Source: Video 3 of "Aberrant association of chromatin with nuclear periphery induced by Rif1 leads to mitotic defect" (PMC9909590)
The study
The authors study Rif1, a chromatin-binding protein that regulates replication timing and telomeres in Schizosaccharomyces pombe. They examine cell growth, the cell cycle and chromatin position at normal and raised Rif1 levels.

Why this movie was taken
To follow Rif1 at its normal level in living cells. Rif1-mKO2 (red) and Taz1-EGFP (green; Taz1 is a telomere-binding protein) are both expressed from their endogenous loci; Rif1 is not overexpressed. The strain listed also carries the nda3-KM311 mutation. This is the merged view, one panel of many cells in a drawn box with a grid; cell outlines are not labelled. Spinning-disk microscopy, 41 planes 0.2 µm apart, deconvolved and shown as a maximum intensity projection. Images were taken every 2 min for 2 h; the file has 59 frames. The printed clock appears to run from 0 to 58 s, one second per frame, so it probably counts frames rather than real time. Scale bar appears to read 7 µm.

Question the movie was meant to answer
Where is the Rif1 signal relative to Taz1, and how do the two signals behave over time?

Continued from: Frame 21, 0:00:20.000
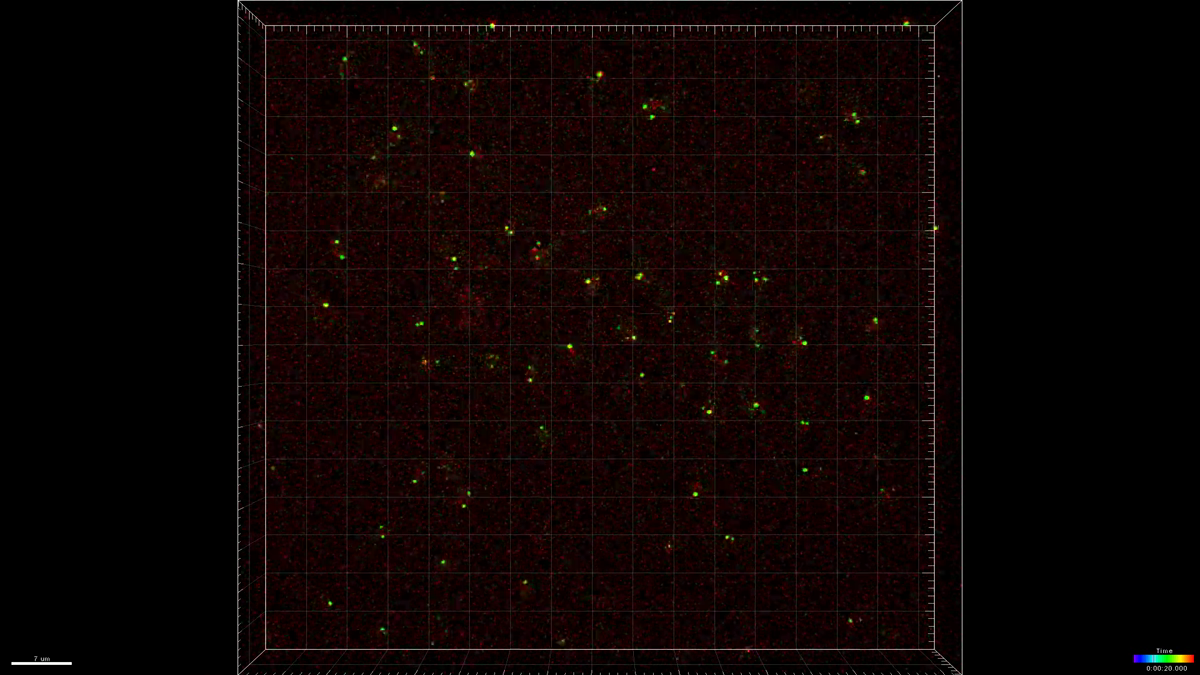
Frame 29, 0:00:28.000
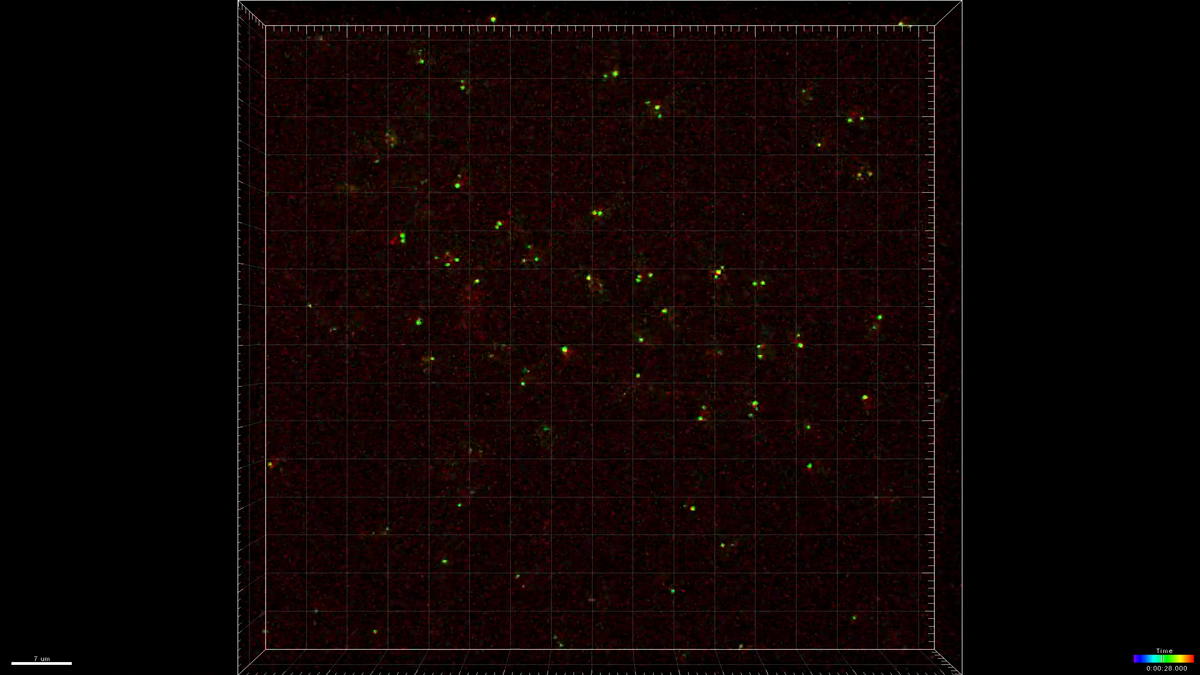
Over these eight intervals (about 16 min at the stated sampling) most nuclei keep or regroup their telomere clusters, but one more nucleus, in the upper left, segregates its chromosomes. Its shared foci dim and stretch into a faint row of Rif1 and Taz1, which parts into two granular masses about 6 µm apart, then 7 and finally 8–9 µm, the same near-1 µm/min course and plateau as before. One sister stays Rif1-rich and the other carries mostly fine Taz1 grains, so the proteins look unevenly shared, though depth could cause this.

Near the top, a nucleus first spreads four Taz1 foci around a Rif1-rich interior, then gathers them into a tight group with one bright shared focus. Just above the centre, a weak row becomes two bright shared foci. Rif1 thus concentrates again where Taz1 gathers, probably because Taz1 recruits it to the clustered telomeres.

Declustering may be starting elsewhere. Another upper-left nucleus keeps a dominant shared focus for most of the interval, then breaks it into small grains. Left of centre, one focus gives way to about four around stronger Rif1. Both resemble early mitosis, though neither has elongated.

A left-hand nucleus shifts about 7 µm with its Taz1 pair still together, probably because the whole cell moved. One persistent Rif1-channel patch, larger than a nucleus and without Taz1 foci, is probably autofluorescence or a dying cell.

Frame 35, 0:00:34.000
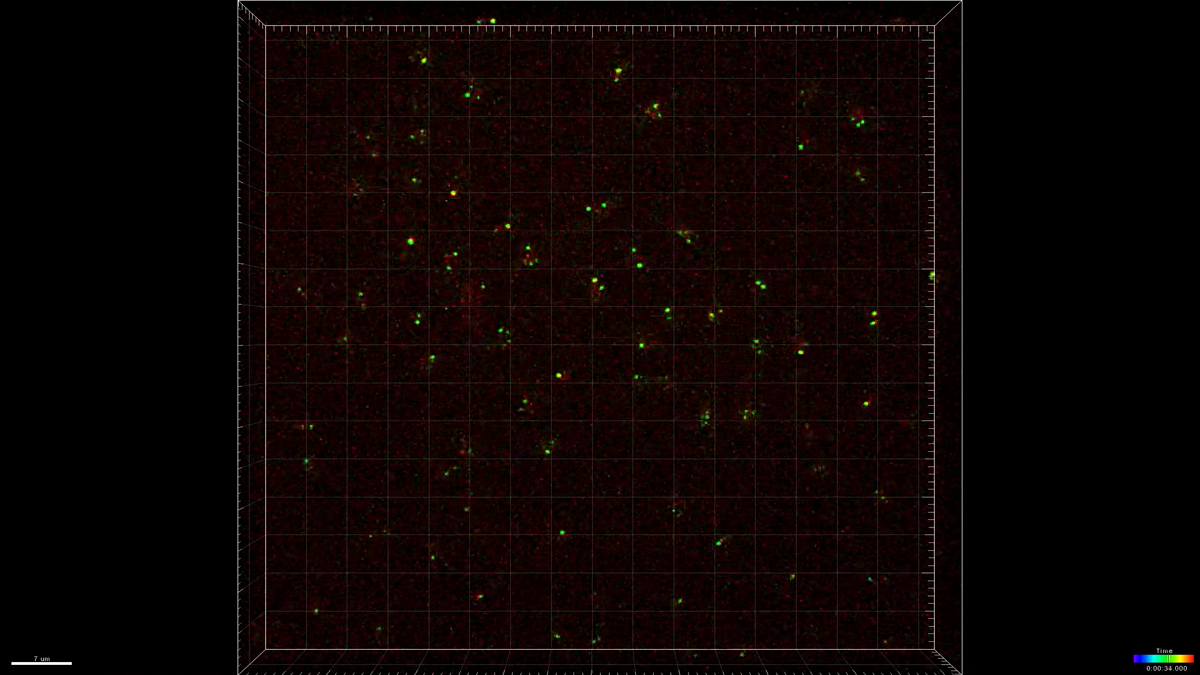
One nucleus clearly segregates its chromosomes in this interval. The upper-left nucleus confirms its suspected mitosis: its grains form a short row, then part into two Rif1- and Taz1-bearing masses, about 4.5, then 7 and 8 µm apart. They then settle closer, near 6 µm, again consistent with nuclei relaxing after spindle breakdown.

Right of centre, two nuclei already about 9 µm apart jump about 4 µm in the same direction within one interval, keeping nearly the same spacing. This is therefore displacement, probably of one cell with two nuclei or of two neighbouring cells pushed together, and not a new division. The upper one spreads its bright foci around Rif1 just before the jump and ends as a short row of several Taz1 foci, so it may be entering mitosis.

Below them, a nucleus replaces one bright focus with a tight column of small Taz1 foci, and its neighbour also spreads its foci into a group, both possibly early mitosis. Several granular nuclei instead regain one or two compact shared foci, probably by telomere regrouping.

The left-of-centre nucleus I suspected of early mitosis never elongates and now shows fewer foci, so projection or cluster dynamics is likelier.

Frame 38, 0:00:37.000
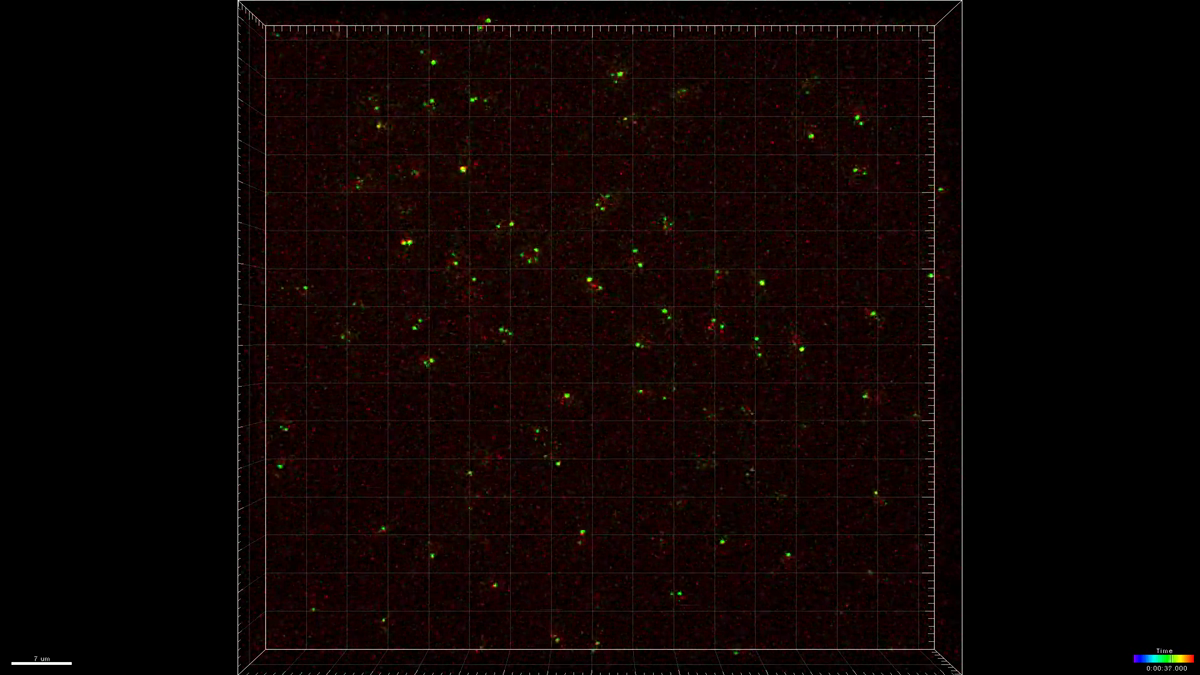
At least three nuclei, probably four, segregate their chromosomes here, the densest run of anaphases so far. Near the top, a nucleus loses its bright shared foci to a granular Rif1/Taz1 patch, stretches to about 3 µm, then appears as sisters about 7 µm apart. Just right of centre, the displaced nucleus with a short row of foci splits, and its sisters reach roughly 3.5, 7 and 8.5 µm apart, with the slowing typical of late spindle elongation.

Below them, the suspected mitosis with the column of Taz1 foci is confirmed. It and the nucleus beside it dim and probably divide in parallel, each leaving faint, granular masses about 6–7 µm apart. Such adjacent, near-synchronous divisions could come from sister cells.

In the upper left, granular nuclei regain shared foci, consistent with telomere regrouping. Nearby, a Taz1-dominated focus becomes two close foci rich in Rif1. The Rif1 background rises only slightly, so Rif1 may be accumulating there, although a change in focus orientation could also expose it.

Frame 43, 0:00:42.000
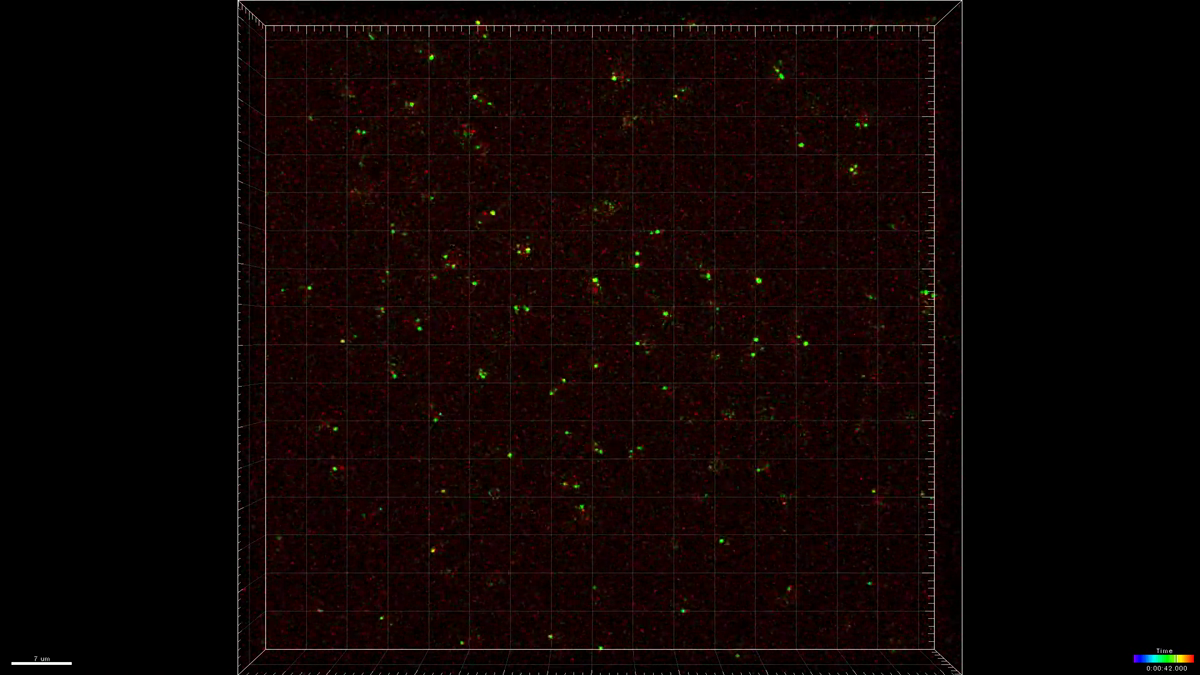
Nuclei remain out of step, with some segregating chromosomes while others rebuild telomere clusters. Right of centre, a nucleus with two shared foci becomes a column about 2 µm long, then parts into two masses about 3 and then 6 µm apart, a clear anaphase at the usual pace. Nearer the right edge, another loses a bright shared focus to a few Taz1 grains and ends as two small groups nearly 4 µm apart, probably also in anaphase. In the upper left, a bright shared focus breaks into a Rif1-rich granular row that is starting to pull apart, with a Taz1 focus at one end.

Just below that, the nucleus with two Rif1-rich foci spreads them into several Taz1 grains amid Rif1. One interval later two compact, bright shared foci lie about 4.5 µm away, while a faint granular nucleus already present above gains a Taz1 focus. The two were separate beforehand and neither formed a row, so displacement and regrouping are likelier than a division.

Just above the centre, a ring of small Taz1 foci gathers into a compact pair, consistent with telomeres regrouping at the envelope.

In the lower left and centre, neighbouring nuclei shift together by about 5–6 µm, probably because whole cells are pushed. A bright pair near the top arrives from the edge, so it is not new clustering.

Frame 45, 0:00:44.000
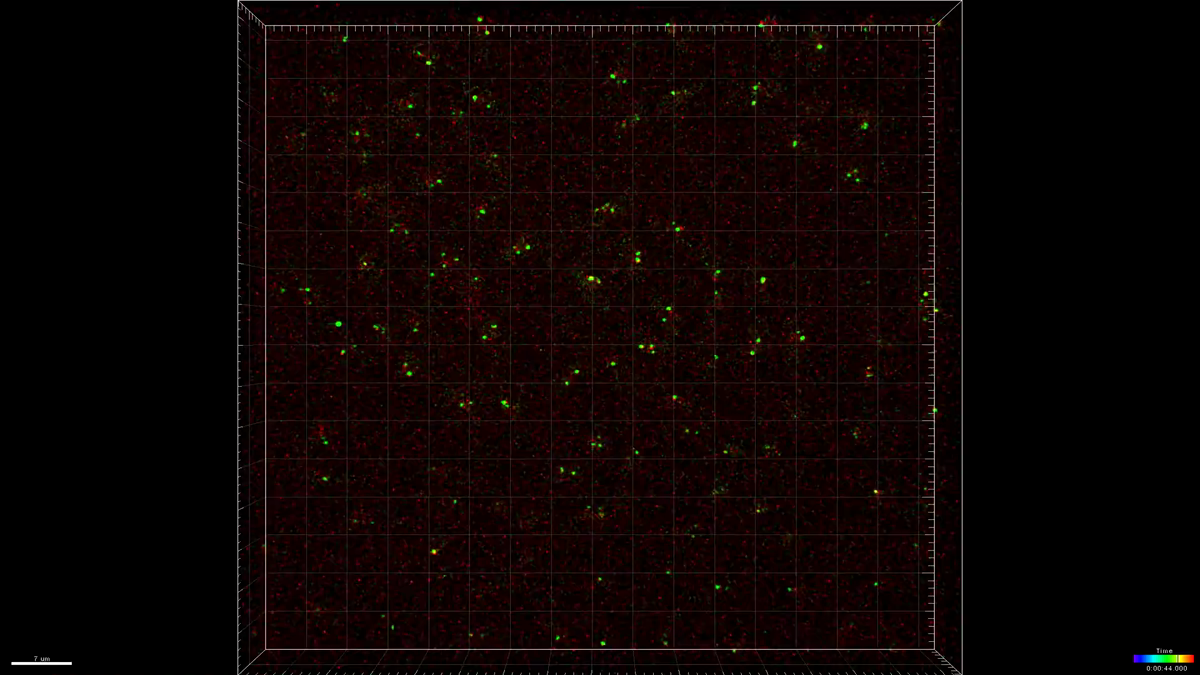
Three chromosome segregations continue while other telomere clusters are moved, merged or rebuilt. In the upper left, the Rif1-rich granular row has split: two faint Rif1/Taz1 masses lie about 5.5 and then 6.5 µm apart, neither with a bright cluster, although one briefly keeps a Rif1-rich grain. Right of centre, the anaphase sisters slow at about 7 and 7.5 µm apart, each with small Taz1 foci. Nearer the right edge, the other pair fades, then reappears as two Taz1 groups about 7 µm apart.

Right of and below the centre, two granular masses about 5 µm apart shift together by roughly 4 µm at nearly constant spacing, as sister nuclei in one displaced cell would. One gains a brighter Taz1 focus, probably early telomere regrouping. Left of centre, a Taz1 pair also moves about 4 µm while turning, so its telomeres stay clustered as the cell shifts.

Just right of centre, two Taz1 foci approach from about 1.4 to 0.7 µm, consistent with clusters sliding along the envelope, or projection. Below the centre, one bright focus breaks into grains amid Rif1, possibly early mitosis.

A large Taz1-channel spot appears abruptly at the left without Rif1, so I would not call it a new telomere cluster.

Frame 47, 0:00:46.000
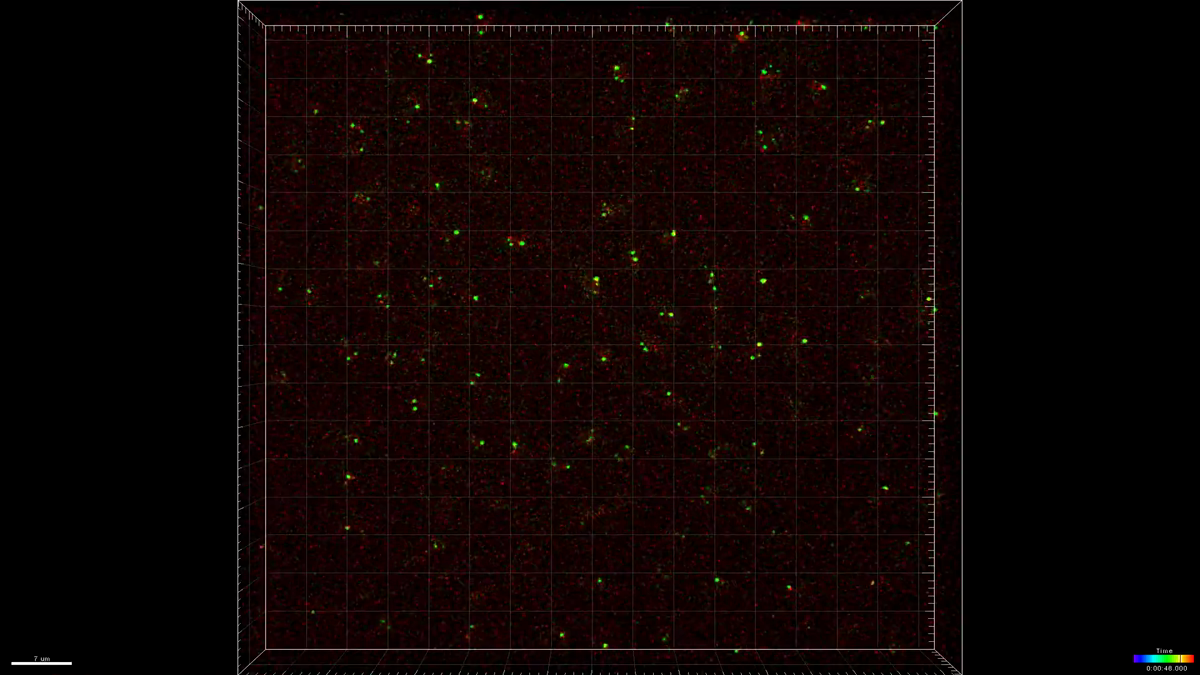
Telomere clusters mostly persist while cells are pushed around, and I see no new clear anaphase. In the upper right, several neighbouring nuclei shift about 5 µm away from the top edge together, most still carrying their Taz1 foci and Rif1 haze. Left of and below the centre, two nuclei about 4 µm apart move about 5 µm as a pair, probably as sisters in one cell. Each ends with one dominant Taz1 focus, consistent with clusters merging or with projection.

Below the centre, a nucleus keeps three foci for one interval, then loses them to a Rif1-rich granular patch. Above the centre, a row of four foci gives way to smaller grains amid Rif1. Both resemble early mitotic declustering, but neither has elongated.

Two Rif1-rich shared foci lower in the field become Taz1-dominated, although Rif1-channel background does not clearly fall. Rif1 may be exchanging there, but depth could explain it.

The large Rif1-free Taz1-channel spot vanishes after one interval, so it was probably not a telomere cluster.

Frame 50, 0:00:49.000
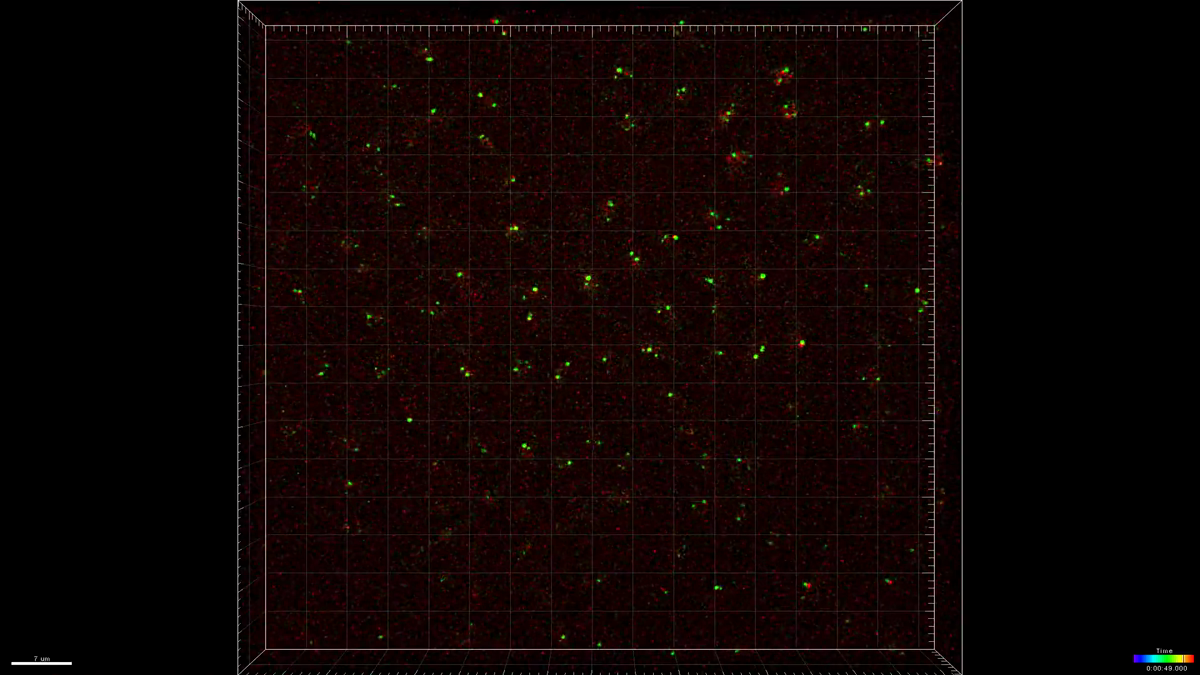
Telomere clusters mostly regroup while cells are displaced, and I see no clear anaphase. In the upper right, several Rif1-rich nuclei travel inward from the top edge together, some by roughly 12 µm, so whole cells are probably being pushed. One briefly shows Taz1 foci at opposite ends of a Rif1-rich band nearly 3 µm long, then is a compact patch again, so this was probably rotation or chromatin rearrangement rather than segregation.

The nucleus above the centre that I suspected of early mitosis regains a brighter Taz1 focus with a smaller one beside it and never elongates, so that reading now looks wrong. Nearby, a column of foci becomes a compact pair. Left of centre, three foci amid Rif1 draw into a tight shared group, consistent with Rif1 staying with merging telomere clusters, or projection.

Nearer the top, two foci instead give way to several small grains around Rif1, possibly early declustering. The suspected nucleus below the centre draws out into a faint row about 4 µm long, then leaves one granular mass with a much weaker patch about 7 µm away. This may be anaphase, but the weaker patch is barely above noise.

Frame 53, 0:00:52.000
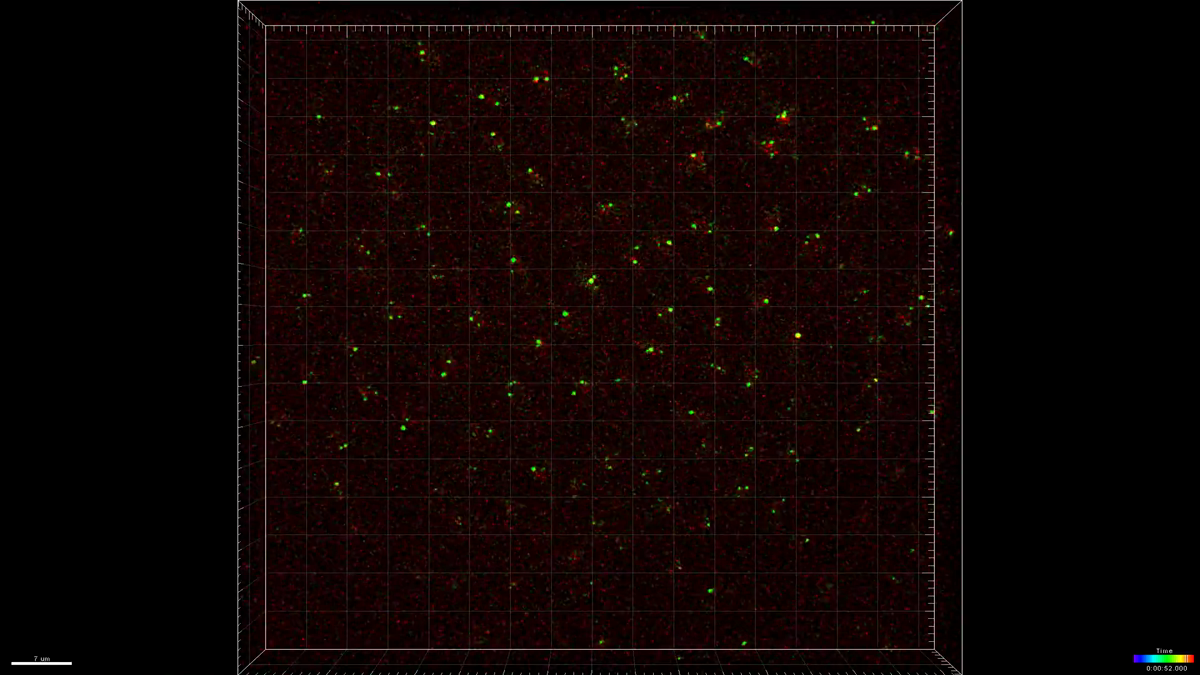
Telomere clusters continue to shift and exchange Rif1 signal, and I see no clear anaphase. In the upper right, several Rif1-rich nuclei move about 5 µm, not all in the same direction, with their foci still attached, so whole cells are probably still being pushed. One of them replaces a Taz1-dominated focus with a bright shared one that persists, and a pair nearer the right edge also gains Rif1. The background does not clearly rise, so Rif1 may be concentrating there, although cluster orientation could also expose it.

Two nuclei may be declustering. Near the top, a bright shared focus holds, then breaks into three or four Taz1 grains in the last interval. In the upper right, a nucleus spreads about three foci around strong Rif1. Just below the first, the nucleus I suspected of declustering dims to a granular patch, but none has elongated.

A compact shared pair near the top arrives from the edge, so it is not new clustering.

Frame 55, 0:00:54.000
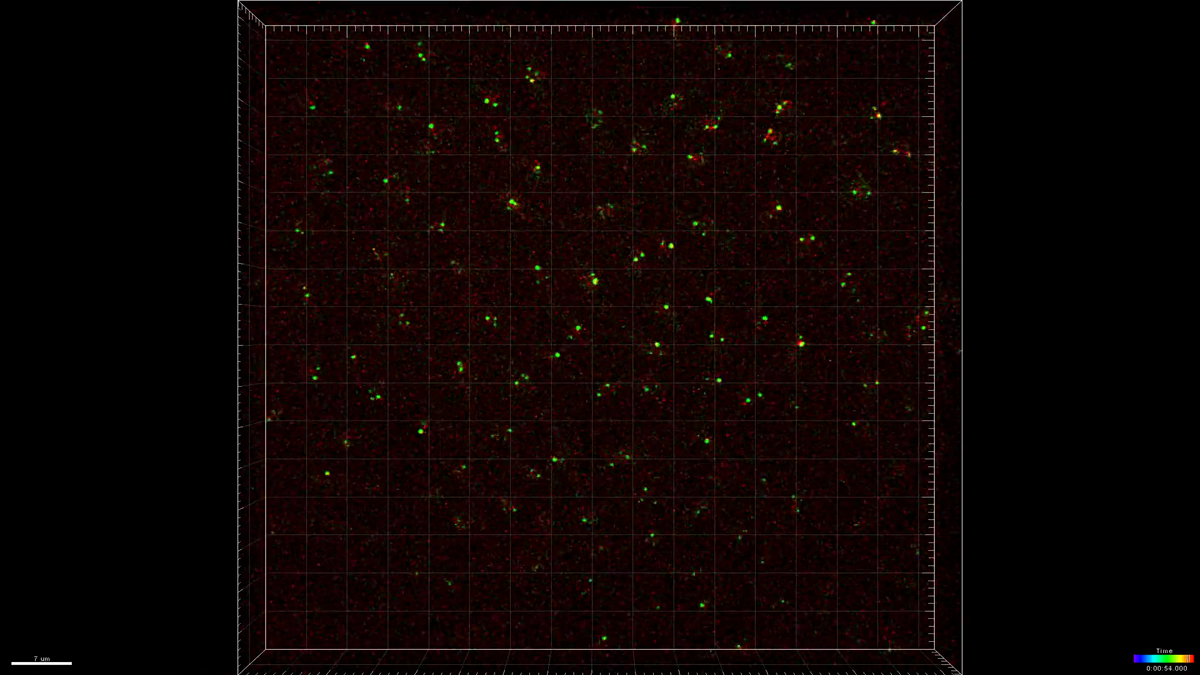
Telomere clusters are dispersing in some nuclei and tightening in others, but I see no clear anaphase. Near the top, the nucleus that had broken its focus into Taz1 grains shifts about 6 µm and becomes a dim granular patch about 3 µm across, which fits continued declustering before mitosis. Above the centre, a nucleus keeps a close Taz1 pair for one interval, then loses it to Rif1-bearing grains, possibly an early sign of the same process.

The dim nucleus just below the first instead regains brighter Taz1 foci without elongating, and the upper-right nucleus with three foci around Rif1 returns to one compact shared focus. My declustering readings for both now look wrong; cluster dynamics or projection is likelier.

One bright shared focus right of the centre becomes Rif1-dominated beside a small Taz1 focus, so Rif1 may vary locally, although depth could contribute. Several nuclei left of the centre shift together by 2–3 µm, then largely stop, consistent with whole cells being pushed.

